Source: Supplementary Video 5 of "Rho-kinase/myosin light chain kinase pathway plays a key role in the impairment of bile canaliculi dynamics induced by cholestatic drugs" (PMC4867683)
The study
The authors culture human HepaRG cells and primary human hepatocytes, expose them for a few hours to one of six compounds, and examine the bile canaliculi (the small spaces between hepatocytes into which bile is secreted), bile acid clearance and the Rho-kinase (ROCK)/myosin light chain kinase pathway.

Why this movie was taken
It is one of the drug-treated recordings, to be compared with a movie of untreated HepaRG cells. Differentiated HepaRG cultures, containing hepatocyte-like and progenitor/primitive biliary-like cells in equal proportions, are treated with 50 µM fasudil, a ROCK inhibitor. Imaging is phase contrast on an inverted microscope at 37 °C with CO2; there is no fluorescent marker. In their phase-contrast analysis the authors take bright objects, selected by shape and area, as bile canaliculi. The large white square is an enlarged view of the small boxed region. One image per minute for 4 h; playback 600x; no clock in the frames. Scale bar 50 µm.

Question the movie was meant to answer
What do the size, shape and movements of the bile canaliculi do over 4 h in fasudil?

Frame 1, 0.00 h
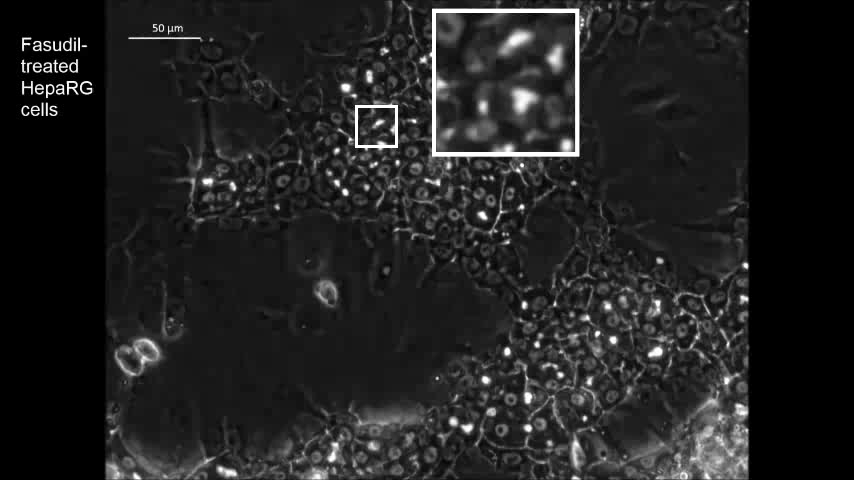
Hepatocyte-like HepaRG cells form compact islands of small polygonal cells with ring-like nuclear outlines, and the broad, dim areas around them are probably occupied by the very flat progenitor/biliary-like cells. Between neighbouring hepatocytes, the apical membranes enclose bile canaliculi, seen here as phase-bright spots and short, angular bars at cell contacts. The thin bright lines linking some of them could be narrow canaliculi or just cell borders; phase contrast alone cannot separate these.

In hepatocytes generally, tight junctions seal this lumen, transporters such as BSEP and MRP2 export bile acids and other solutes, and water follows by osmosis. A belt of actomyosin around the lumen contracts and relaxes, helping to move bile along. MLCK phosphorylates the myosin light chain to drive contraction, while ROCK sustains it, largely by restraining myosin phosphatase. Fasudil should therefore lower wall tension. If secretion continues, the lumens would be expected to widen and lose their contractile movements, which the movie can test.

At the start, the canaliculi are mostly small and separate, only a few micrometres across and much smaller than the cells. Several in the enlarged region are angular or elongated, as expected of lumens squeezed between tensed neighbours. Their dynamics cannot be judged from one frame.

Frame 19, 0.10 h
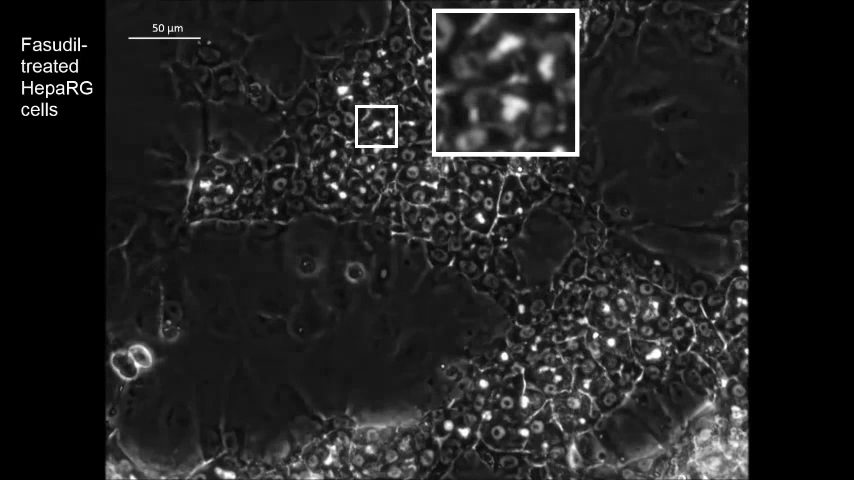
In the first six minutes, the hepatocytes have kept nearly all their canaliculi, in the same places between the same neighbours, with no general widening. If fasudil has begun to lower ROCK activity, any fall in wall tension has not yet produced clear dilation. A lumen can swell only as fast as secreted solutes draw in water, so some lag is plausible even if myosin is already being dephosphorylated.

Individual lumens are changing modestly. In the enlarged region, the three-cornered canaliculus becomes more lobed but keeps its area, about 17 µm². A small lumen beside it gradually fades, while a thin one between it and the slanted lumen brightens. Fluid may be passing from one space to another, but the hepatocyte borders also become more distinct over the same minutes, so a focus shift could explain part of both changes. These small changes neither show coordinated contraction nor establish that contractility has been lost.

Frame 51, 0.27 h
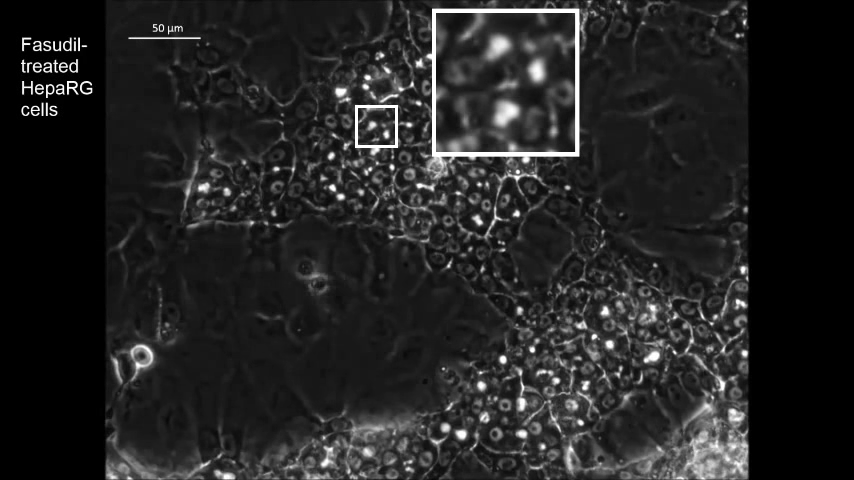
Individual canaliculi are beginning to round up, with little widening across the hepatocyte islands. In the enlarged region, the slanted, elongated lumen shortens from about 7 to 5 µm and thickens into a compact spot without changing its area, and the three-cornered one softens its corners while remaining lobed. The small lumen beside it keeps dimming, so it may be emptying, whereas the thin one between the larger lumens is still bright; focus could contribute to both.

Falling actomyosin tension probably lets luminal pressure smooth the walls: a slack lumen can become rounder before it gains much volume. Contraction along a lumen's long axis could also shorten it, so rounding alone does not prove relaxation. The slow, one-way change over about ten minutes, without a clear squeeze and refilling, slightly favours relaxation.

Nearby, one patch of the hepatocyte island turns bright and granular, perhaps a cell blebbing or debris settling. At the side of the flat area, one of two paired, haloed cells loses its roundness and flattens into a bright-edged, spread cell, so attachment and spreading go on in the drug.

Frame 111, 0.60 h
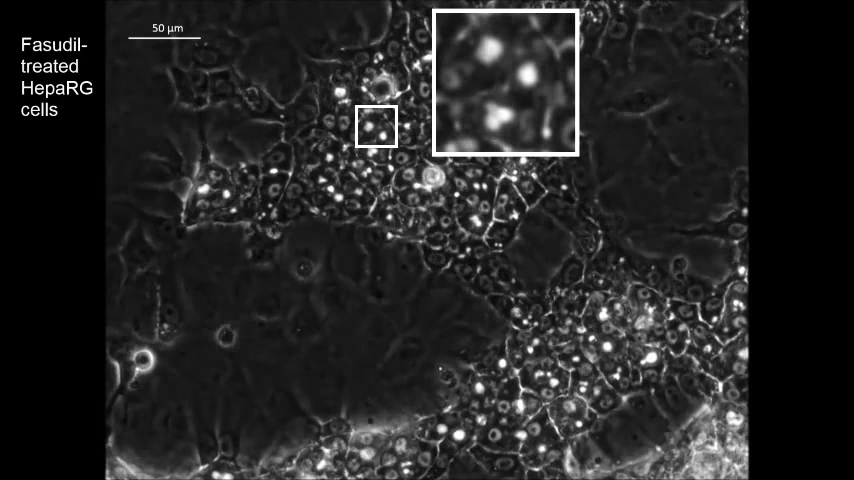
The canaliculi continue to round up, and the first swelling follows. In the enlarged region, the upper lumen loses its angular outline and the right-hand one turns from an oblong into a compact disc, both within about ten minutes; from about 0.45 h each then gains nearly a fifth in area. Across the islands, 24 of 43 lumens followed are more than a tenth larger than at 0.27 h. The lower lumen keeps distinct lobes, perhaps because it spans a junction of several cells or remains pinned by tight junctions. The thin lumen between them is now nearly gone; it may have closed or drained, though a focus change remains possible.

Rounding first and swelling second, without visible squeeze-and-refill cycles, strengthens the case for lower actomyosin tension: luminal pressure shapes slack walls before secreted fluid has time to accumulate.

The granular patch noted earlier resolves into a smooth-edged, rounded body, so it is more likely a cell rounding up or lying over the island than debris. Above the boxed region another broad, dark-centred cell draws in to a haloed ring. Another rounded cell travels steadily across the flat cells, either crawling or drifting.

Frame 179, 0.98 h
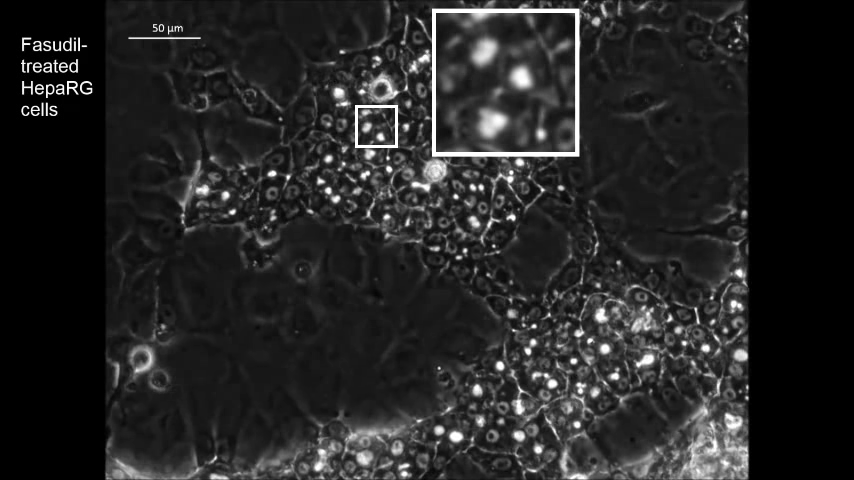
The hepatocytes are now filling their canaliculi steadily: over these 23 minutes 31 of 43 lumens followed grow by more than a tenth, and the median area rises from about 18 to 23 µm². In the enlarged region, the three main lumens stay compact and bright and each gains a little, the lower one most, while keeping its lobes. None squeezes and refills. Growth spread over many lumens, with quiet walls, fits continued secretion into spaces whose actomyosin belt no longer resists or expels fluid; reduced drainage would look the same.

The response is uneven in shape. An elongated lumen beside the rounded cell in the upper island persists as a bar, so rounding is not universal. Among the larger hepatocytes at that island's edge, the bright border network gradually thins and dims. These borders may be slackening or narrow lumens emptying, although a focus shift could contribute.

The rounded cell crossing the flat layer covers roughly 50 µm and slows beside another rounded cell. Its sustained path suggests crawling, though drift cannot be excluded.

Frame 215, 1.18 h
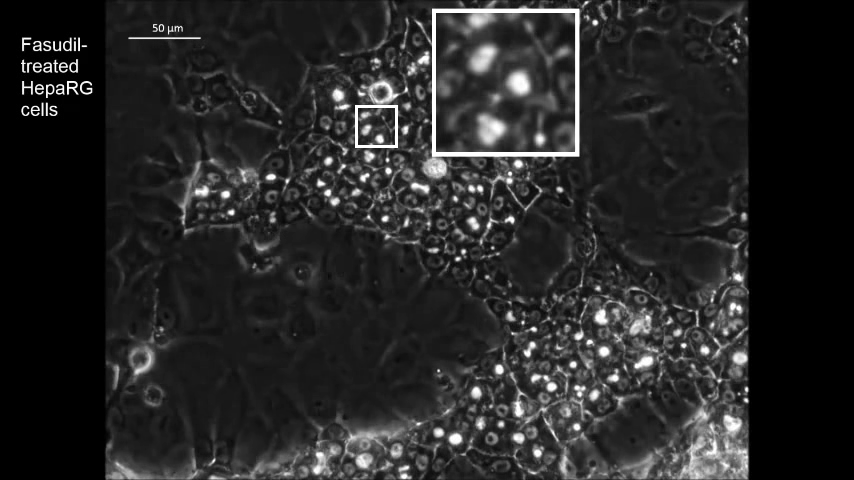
The hepatocytes go on filling their canaliculi at about the same pace, although 12 minutes is short enough to make each step small. In the enlarged region, the upper lumen becomes slightly oblong again, the right-hand one gains about a fifth in area, and the lower one keeps its lobes. None squeezes and refills, so the walls still look mechanically quiet, as expected with ROCK inhibited. The elongated lumen beside the rounded cell is still a bar about 15 µm long, but it has widened from about 4 to between 5 and 6 µm since the first minutes. This canaliculus therefore dilates sideways instead of rounding, perhaps because cell junctions fix its ends. The bright borders at that island's edge persist without collapsing.

A new granular cluster appears in the left-hand hepatocyte island and another near the bright borders. These may be cells blebbing or dying; because blebbing usually needs ROCK-driven contractility, material shed onto the island is also possible. On the flat layer, a rounded cell moves about 10 µm away from its larger neighbour, so their contact was brief.

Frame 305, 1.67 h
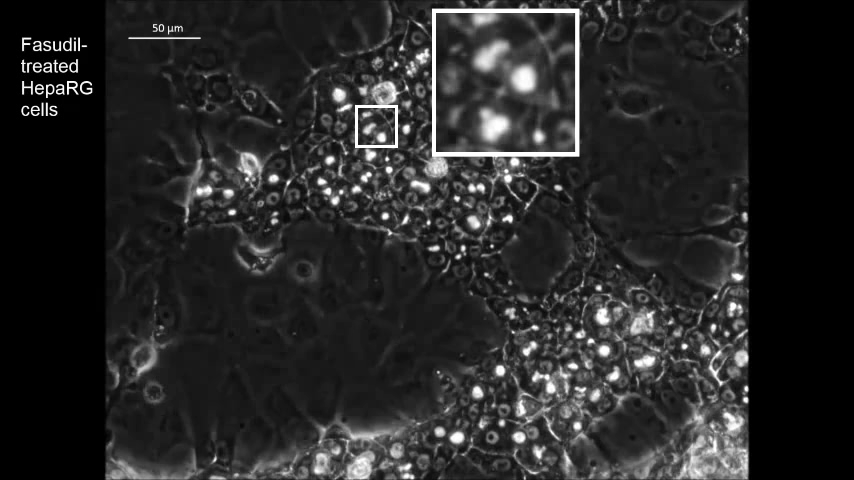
The hepatocytes keep inflating most canaliculi: 31 of 43 lumens followed gain more than a tenth in this half hour, and the median reaches about 28 µm², more than twice the starting value. In the enlarged region, the upper lumen broadens from an oblong into a two-lobed space, the right-hand one grows by about a third, and the lower one spreads while keeping its lobes. The gain is gradual and without visible squeezing, as expected if secretion is inflating walls slackened by ROCK inhibition. Lobes may mark where junctions still pin the wall, or where adjacent lumens are merging. Filling does not require rounding: the long bar in the upper island keeps its length but is now nearly 7 µm wide. A few lumens stay small.

The haloed round cell above the boxed region loses its smooth rim and turns granular within about 15 minutes, possibly blebbing or becoming vacuolated. In the left-hand island, the granular cluster gives way to a smooth, curved body, making a rounding cell more likely than shed material. On the right, a flat cell begins to draw in its ends and widen.

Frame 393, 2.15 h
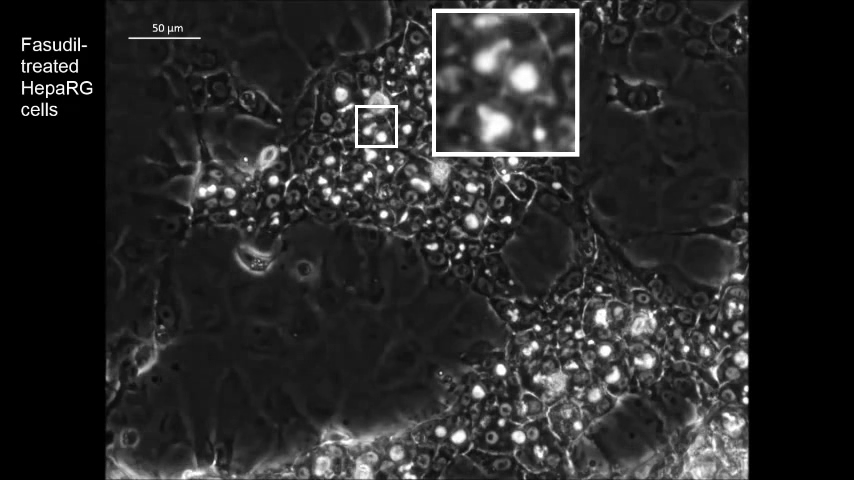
The hepatocytes continue to enlarge their canaliculi while some change shape. In the enlarged region, all three lumens gain area: the upper one stretches from a two-lobed space into a bent, oblong one, the lower one sharpens into a broad three-cornered form, and the right-hand one becomes a fuller disc. Slack walls probably yield to luminal pressure where junctions allow, so a lumen among several cells can spread into corners instead of becoming a sphere. In the upper island, two neighbouring round lumens run together, as if the membrane between them had opened. No squeeze-and-refill appears, and the bar keeps widening.

The smooth body in the left-hand island travels about 15 µm along it, so it is probably a loosely attached or crawling cell, not a hepatocyte rounding in place. The granular cell above the boxed region loses its halo and looks smaller, perhaps flattening or degenerating.

On the right, the flat cell that was drawing in has become compact and bright-edged, and from about 2.0 h a straight dark bar flanked by paler zones stands across its middle. This looks like a metaphase plate seen edge-on, so a flat cell is in mitosis under fasudil.

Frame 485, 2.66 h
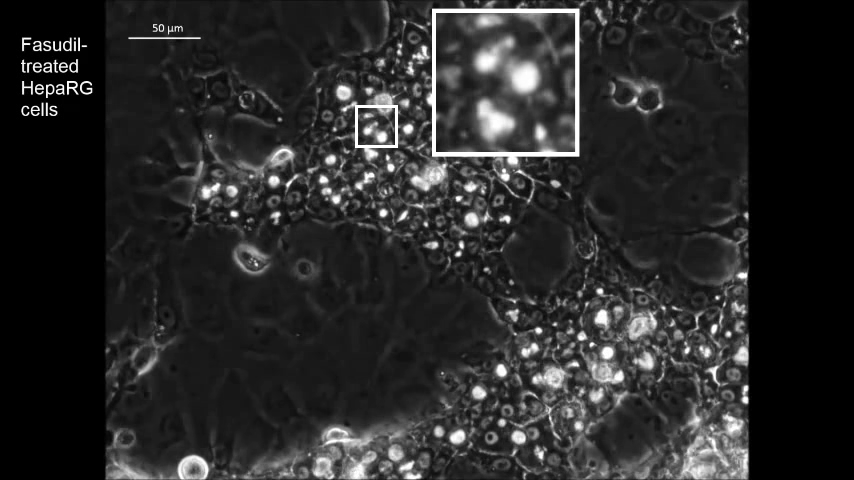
The hepatocytes' response begins to diverge: the median lumen levels off near 31 µm², but 21 of 43 followed still gain more than a tenth while seven lose as much. In the enlarged region, all three keep growing. The right-hand disc gains about a fifth, the lower lumen loses its sharp corners and becomes knobbly, and the upper one narrows between its two ends. No clear squeeze-and-refill appears in them, so their walls still look slack, with secretion probably outpacing fluid loss. Where a lumen shrinks without refilling, leakage, drainage into a neighbour or lower secretion is more likely than a normal contraction. The upper island's bar can no longer be judged well, because the adjacent granular cell has shifted partly against it.

The mitotic cell on the right divides. Its plate persists until about 2.45 h, then disappears, and a furrow cuts the cell into two rounded, bright-rimmed daughters within about five minutes. Cytokinesis normally uses ROCK among other activators of myosin, so in this cell other routes, or residual ROCK, are enough. A haloed round cell also appears at the lower edge and then stays put, while the cell over the left-hand island shifts a little farther along it.

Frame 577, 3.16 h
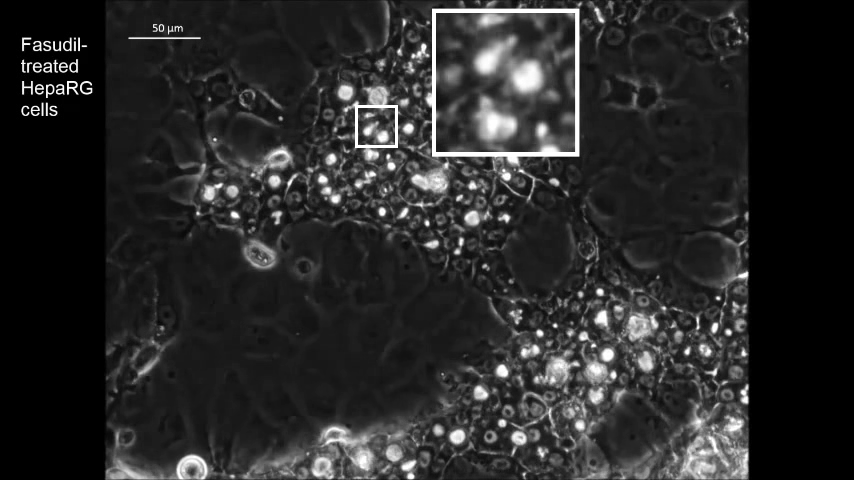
The hepatocytes now split between filling and emptying lumens: of 43 followed, 13 grow and 12 shrink by more than a tenth, so the median stays near 31 µm². In the enlarged region, all three still gain. The upper lumen loses its waist and becomes a slanted oblong, the lower one shifts its lobes and grows by about an eighth, and the right-hand disc gains slightly. Slow reshaping without squeeze-and-refill probably reflects slack walls yielding to pressure and neighbouring cells. Elsewhere in the upper island, the pair of lumens that ran together loses over a third of its area and does not refill, which suggests leakage or drainage. In HepaRG cells given a different drug, entacapone, canaliculi also dilated first and constricted later (PMC8272035), over a longer time. The upper island's bar is still elongated beside the granular cell.

The daughter cells on the right lose their bright rims within about 15 minutes and flatten into dark, angular cells that remain side by side, so fasudil has not prevented division, separation or spreading. The haloed cell below the upper island moves only several micrometres.

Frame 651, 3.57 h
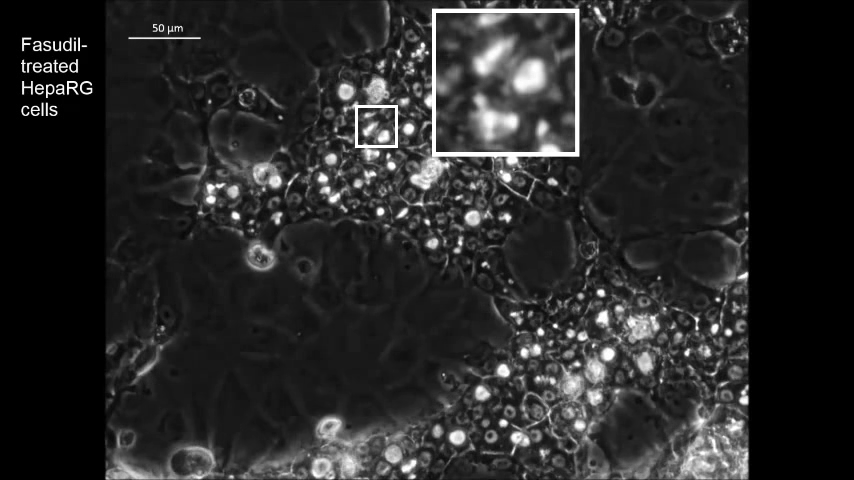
The hepatocytes still show mixed behaviour: most canaliculi change little in size, a minority keep swelling and some keep shrinking. In the enlarged region, the upper lumen loses its thin tip and becomes a more even slanted bar about 10 µm long, the lower one puts out distinct corners and gains slightly, and the right-hand disc keeps its area but becomes taller than wide. Below the upper island's bar, a wedge-shaped lumen becomes more compact. Late rounding and elongation in the same culture suggest that slack walls are being shaped locally, by luminal pressure and moving neighbours. Some residual contraction is possible, but no squeeze-and-refill appears in these lumens.

Granular bodies shift over the islands: one in the lower-right island ends about 15 µm away after doubling back on its way, and the one beside the bar shifts up and partly over it. These are probably cells lying on the hepatocytes, so not every bright round object is a lumen.

The stationary haloed cell at the lower edge loses its bright rim within several minutes near 3.45 h and swells to about 30 µm across, its contents granular and drawn to one side. Sudden loss of refractility with ballooning suggests a dying, leaky cell; rapid spreading is less likely because its outline stays smooth and rounded.

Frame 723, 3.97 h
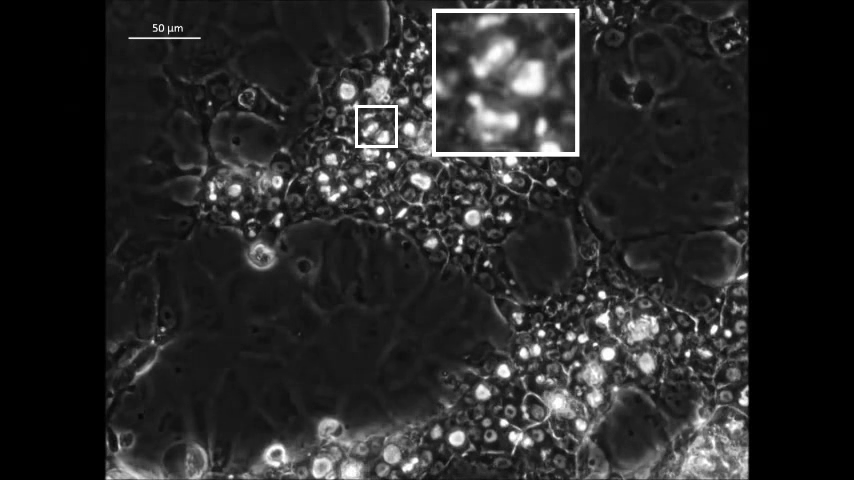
The hepatocytes end the recording with slack, widened canaliculi of many shapes rather than uniform spheres. Most change little in these 24 minutes, but in the enlarged region all three still gain: the upper lumen thickens from a narrow bar into a lobed oblong, the lower one stretches sideways with a projecting corner, and the right-hand one becomes more angular. Pressure against locally pinned, low-tension walls would explain this, although neighbouring cells or residual contraction may also contribute. No clear squeeze-and-refill appears in them, while the pair of lumens that ran together in the upper island has nearly vanished.

The granular cell covering the upper island's bar moves off within minutes around 3.8 h, uncovering a broad, smooth oblong in the same place and with the same length, about 16 µm, but now 10 µm wide against 4 µm at first. This canaliculus dilated strongly without ever becoming round.

The same granular cell as before moves about 15 µm over the lower-right island. The swollen cell at the lower edge becomes a smooth sphere, half clear and half granular, which supports death by ballooning. A new haloed cell appears near the lower edge, either settling or rounding up.

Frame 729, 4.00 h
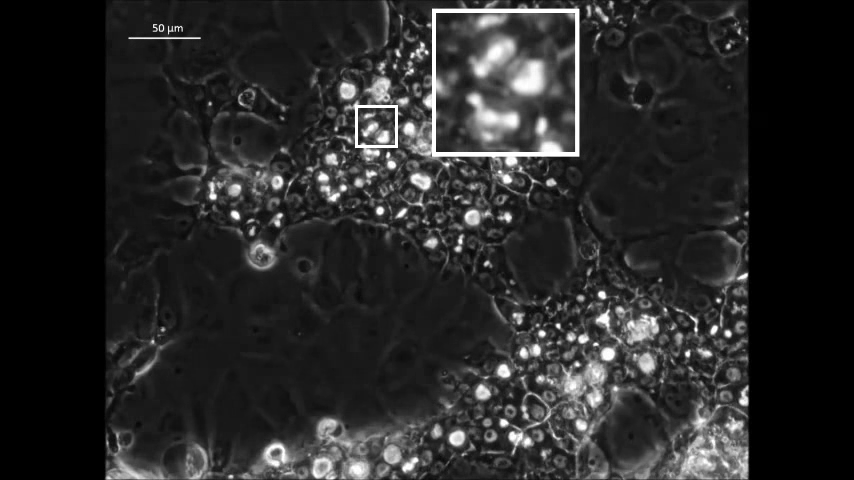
The hepatocytes keep their canaliculi essentially unchanged in these last two minutes: in the enlarged region, the lobed upper lumen, the cornered lower one and the angular right-hand one all hold their outlines. Two minutes is too short to test for slow contractions, but the stillness fits reshaping that has taken tens of minutes, without abrupt squeezing.

The clear event is in the lower-right island, where a granular cell shifts about 15 µm in uneven steps, mostly in the final minute, and stops beside another granular cell. Hepatocyte borders and a ring-like nucleus show where it had been, so it lay over the hepatocytes and the tissue beneath is intact. This speed is high for an adherent crawling cell, so a loosely attached cell pushed by medium flow is as likely as fast amoeboid movement.

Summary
Hepatocyte-like cells seal canaliculi between their apical membranes. Secretion is known to inflate these lumens, while pericanalicular actomyosin resists and helps expel fluid. Fasudil should weaken that resistance by inhibiting ROCK and so raising myosin phosphatase activity.

At 0 h the canaliculi are mostly small and often angular. By about 0.3–0.45 h several have rounded with little gain in area, probably because pressure smooths slackening walls. Swelling then starts and continues without a pause: the median of 43 lumens followed throughout rises from about 12 µm² to 18 at 0.6 h, 24 at 1.2 h and 31 at 2.15 h. After about 2.2 h the response diverges. Many lumens keep growing to the end, while a minority, including a pair that had run together, shrink without refilling, so the median changes little until the last half hour. The hepatocyte islands remain coherent throughout, while rounded or granular cells move over or beside them; one cell at the lower edge swells and probably dies near 3.5 h.

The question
The canaliculi dilate, slowly and unevenly. The three lumens in the enlarged region grow from about 14, 9 and 17 µm² to 41, 46 and 52 µm², almost steadily from 0.45 h. Two thirds of the 43 lumens are at least 1.4 times larger at 4 h than at 0.10 h. Rounding is only an early phase: the boxed lumens end lobed, cornered and angular, and a bar in the upper island widens from 4 to 10 µm while keeping its length.

Rhythmic movement is much reduced. In the untreated HepaRG movie, lumens followed in the same way keep a median size near 22 µm², with some growing and some shrinking. There, 22 of 40 clearly followed lumens shrink and refill by a fifth or more, against 1 of 24 here. Once the growth trend is removed the gap is smaller, so some residual motion remains. Other HepaRG cultures also show repeated constriction and dilation without drug (PMC8272035). This fits loss of actomyosin tension, but it is one field per condition, and nothing in the movie reports ROCK or myosin activity. Overlying cells can mimic lumens, and focus changes affect the smallest ones early on.

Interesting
1. Canaliculi round before they fill, then many become lobed or cornered as they widen. Wall tension may fall faster than fluid accumulates. Junctions may then pin the slack wall, or apical bulkheads, the actomyosin-bearing membrane folds that join hepatocytes across the lumen (PMC9930133). I am fairly sure of the sequence, less of the cause. Imaging ZO-1, F-actin and a secreted fluorescent bile acid, with and without blocked secretion, would test this.

2. Flat-cell areas beside the islands gain smooth, rounded, bright margins, especially by 3.16–4.00 h, while parts of the bright hepatocyte border network become less prominent. Tension may be redistributed between the two cell types, or the flat cells may thicken; focus could contribute. Confidence is moderate for the outlines, low for the mechanism. Laser ablation of borders and confocal height measurements would help.

3. A flat cell on the right rounds from about 1.4 h, shows a metaphase-like plate from about 2.0 to 2.45 h, furrows within about five minutes near 2.55 h, and its daughters respread as neighbours. ROCK usually supports furrowing, so either it is dispensable here or its inhibition is incomplete. I am confident of the division; a midbody marker would show whether the daughters separate fully.

4. Some lumens swell and then empty after about 2 h. Leaking tight junctions, drainage into neighbours or late contraction could each explain it. Confidence is good for the shrinkage, low for the cause; a sealed fluorescent tracer would distinguish leakage from expulsion.

